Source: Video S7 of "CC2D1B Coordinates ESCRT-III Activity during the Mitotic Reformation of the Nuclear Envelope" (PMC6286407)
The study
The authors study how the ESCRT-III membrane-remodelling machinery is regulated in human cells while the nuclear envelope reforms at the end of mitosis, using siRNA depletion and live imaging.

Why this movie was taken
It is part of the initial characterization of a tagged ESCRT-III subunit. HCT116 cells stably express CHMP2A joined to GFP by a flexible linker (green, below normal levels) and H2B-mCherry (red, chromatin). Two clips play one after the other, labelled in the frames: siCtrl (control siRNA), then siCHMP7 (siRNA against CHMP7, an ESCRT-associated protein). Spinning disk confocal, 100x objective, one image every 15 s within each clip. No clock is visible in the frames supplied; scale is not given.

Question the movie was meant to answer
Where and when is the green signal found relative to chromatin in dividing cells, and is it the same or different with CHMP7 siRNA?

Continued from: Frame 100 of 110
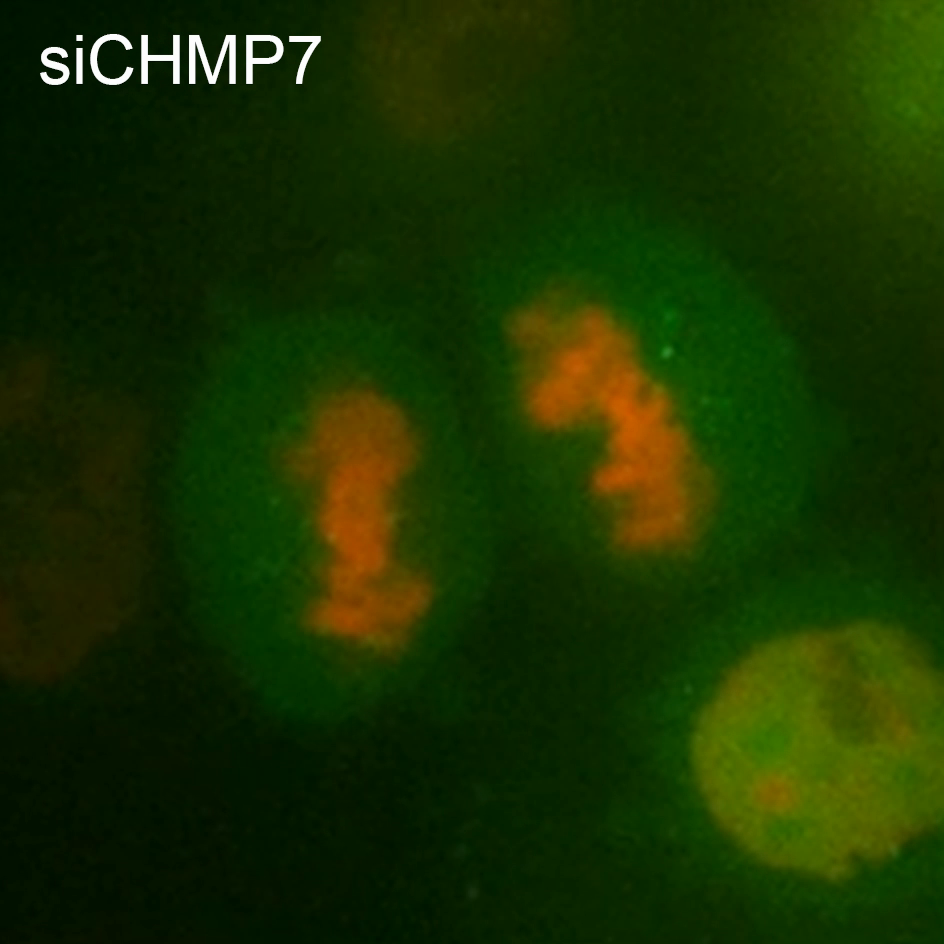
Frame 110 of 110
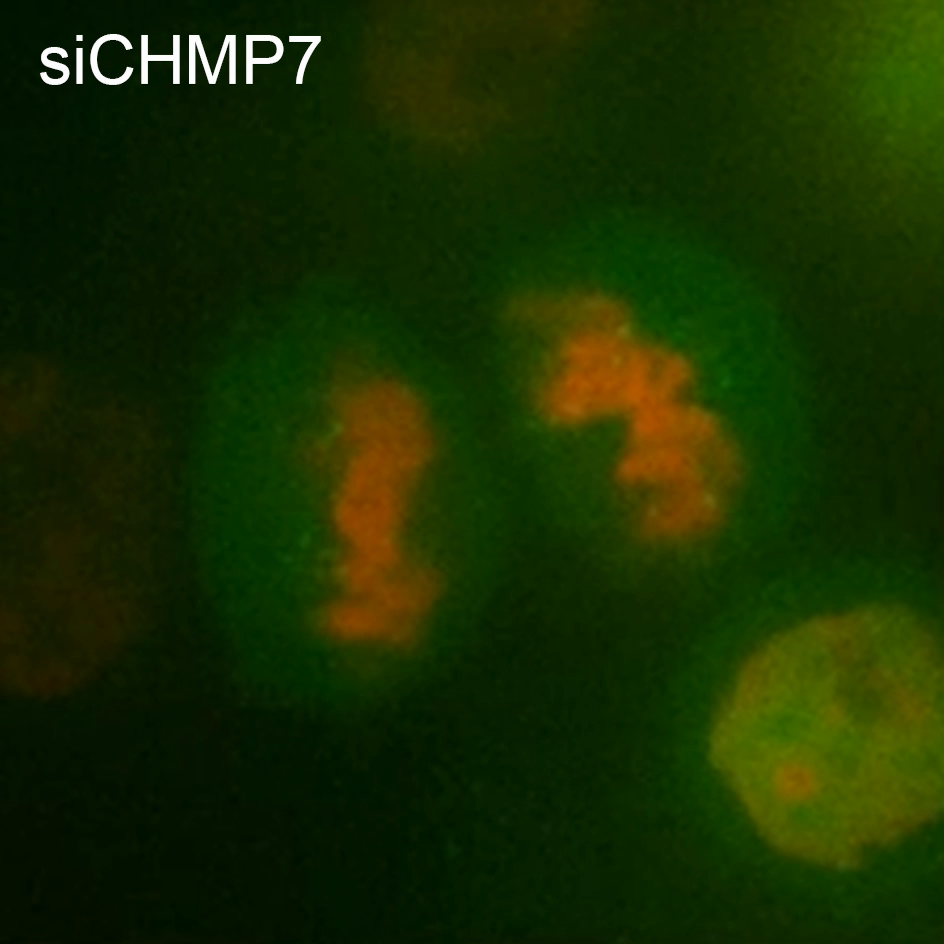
The CHMP7-siRNA cell ends its clip, about 13 minutes after the first anaphase image, without ever building the ESCRT-III assemblies that the control made on both sets of chromatin. ESCRT-III-GFP is still mostly diffuse in the cytoplasm, and the faint grains beside one daughter's waist did not persist. In the last minute, however, small foci became more numerous, in that daughter's polar cytoplasm and along its chromatin edge, and over the other daughter's chromatin. Many shift or vanish between images, as mobile endosomal puncta might, but a few on or beside chromatin hold their place for 30 to 45 seconds. They are a fraction of the control's peak strength although this cell has the brighter GFP pool. Weak, late recruitment through residual CHMP7 or another route therefore stays open, and the clip stops too soon to show whether it grows.

Both chromatin masses became a little smoother and dimmer, and one folded more tightly, so mitotic exit probably continues, although bleaching adds to the dimming. Their outlines remain less spread than the control's at the same time, so decondensation seems to lag.

The comparison supports CHMP7 acting upstream of the tagged subunit at the reforming envelope. It rests on one cell per condition, and neither CHMP7 level nor envelope sealing is shown.

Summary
At mitotic exit, human cells wrap each chromatin mass in ER-derived membrane. From other work, ESCRT-III polymers help seal its remaining holes, and VPS4 then removes them. In the control cell, the tagged ESCRT-III subunit was diffuse in anaphase (0 min) and still diffuse when the furrow was indenting (3.5 min). Foci appeared on both chromatin masses at about 4.5 min and numbered a few dozen by 7 min, along pole-facing hollows, furrow-facing sides and clefts. They clustered and peaked at about 8.5 min, had fallen to about a dozen by 10.5 min, and were almost gone by 14 min, except for one focus at a chromatin waist. A diffuse cytoplasmic pool persisted, so assembly is a brief, local event.

The CHMP7-siRNA cell began at a similar stage, furrowed on a similar schedule (3.5 min) and narrowed to a neck by 7 min. It built no comparable assemblies through 13 min, although its cytoplasm held over twice the control's GFP signal. It showed only sparse weak foci: one at a chromatin tip lasting about a minute near 10 min, and a few near the end that held still for 30 to 45 s. Its chromatid sets separated less (about 15% against a third by 3.5 min), and its chromatin had spread about a quarter by 12 min, against two thirds in the control.

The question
The subunit is cytoplasmic in anaphase, then gathers for several minutes in discrete foci on both chromatin masses during cytokinesis; with CHMP7 siRNA this wave is missing. The movie answers where and when clearly for the cells shown: compare frame 29 with frame 86 (both 7 min) and frame 35 with frame 92 (both 8.5 min, the control peak), with frames 1 and 58 as matched baselines and frames 43, 57, 100 and 110 for later times. The study's companion movie of the other subunit shows the same contrast, and CHMP7 depletion blocks recruitment of both CHMP4B and CHMP2A in HeLa cells [PMC5069351]. The wider comparison is answered only partly, because there is one dividing cell per condition, one siRNA condition and no measure of CHMP7. It supports CHMP7 acting upstream, but not whether the route is direct, whether weak late recruitment remains, or whether envelopes sealed. The numbering of the paper's files points to Video S6, and so to CHMP4B, rather than Video S7 (CHMP2A); the frames do not name the subunit.

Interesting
1. The last control focus sat at a narrow chromatin waist, and its sister's waist focus vanished as the chromatin there thickened. Persistent microtubules or membrane may delay sealing at deep clefts, or the waist may be the last of the chromatin core where ESCRT-III is normally recruited [PMC12607486]. Moderately sure of the pattern, unsure of the cause. Test: z-stacks with labelled tubulin and LEM2, plus spastin depletion.

2. Two chromatin knobs stayed near the furrow in the control cell, and a later furrow-facing patch carried no clear ESCRT-III focus. If the patch is lagging chromatin, it may recruit ESCRT-III poorly or late. Low confidence, because both left focus. Test: z-stacks of many lagging chromosomes, with a nuclear-import reporter to score sealing.

3. Chromatin spread more slowly in the CHMP7-siRNA cell although its furrow kept pace. Leaky envelopes might slow nuclear import and decondensation, or this may be cell variation, tilt or focus. Low confidence from one cell. Test: nuclear volume and import in many cells timed from anaphase onset, with siRNA-resistant CHMP7 rescue. (A neighbour's nuclear GFP in this clip is probably not a CHMP7 effect, since a control neighbour in the companion movie also has GFP-bright nuclei.)

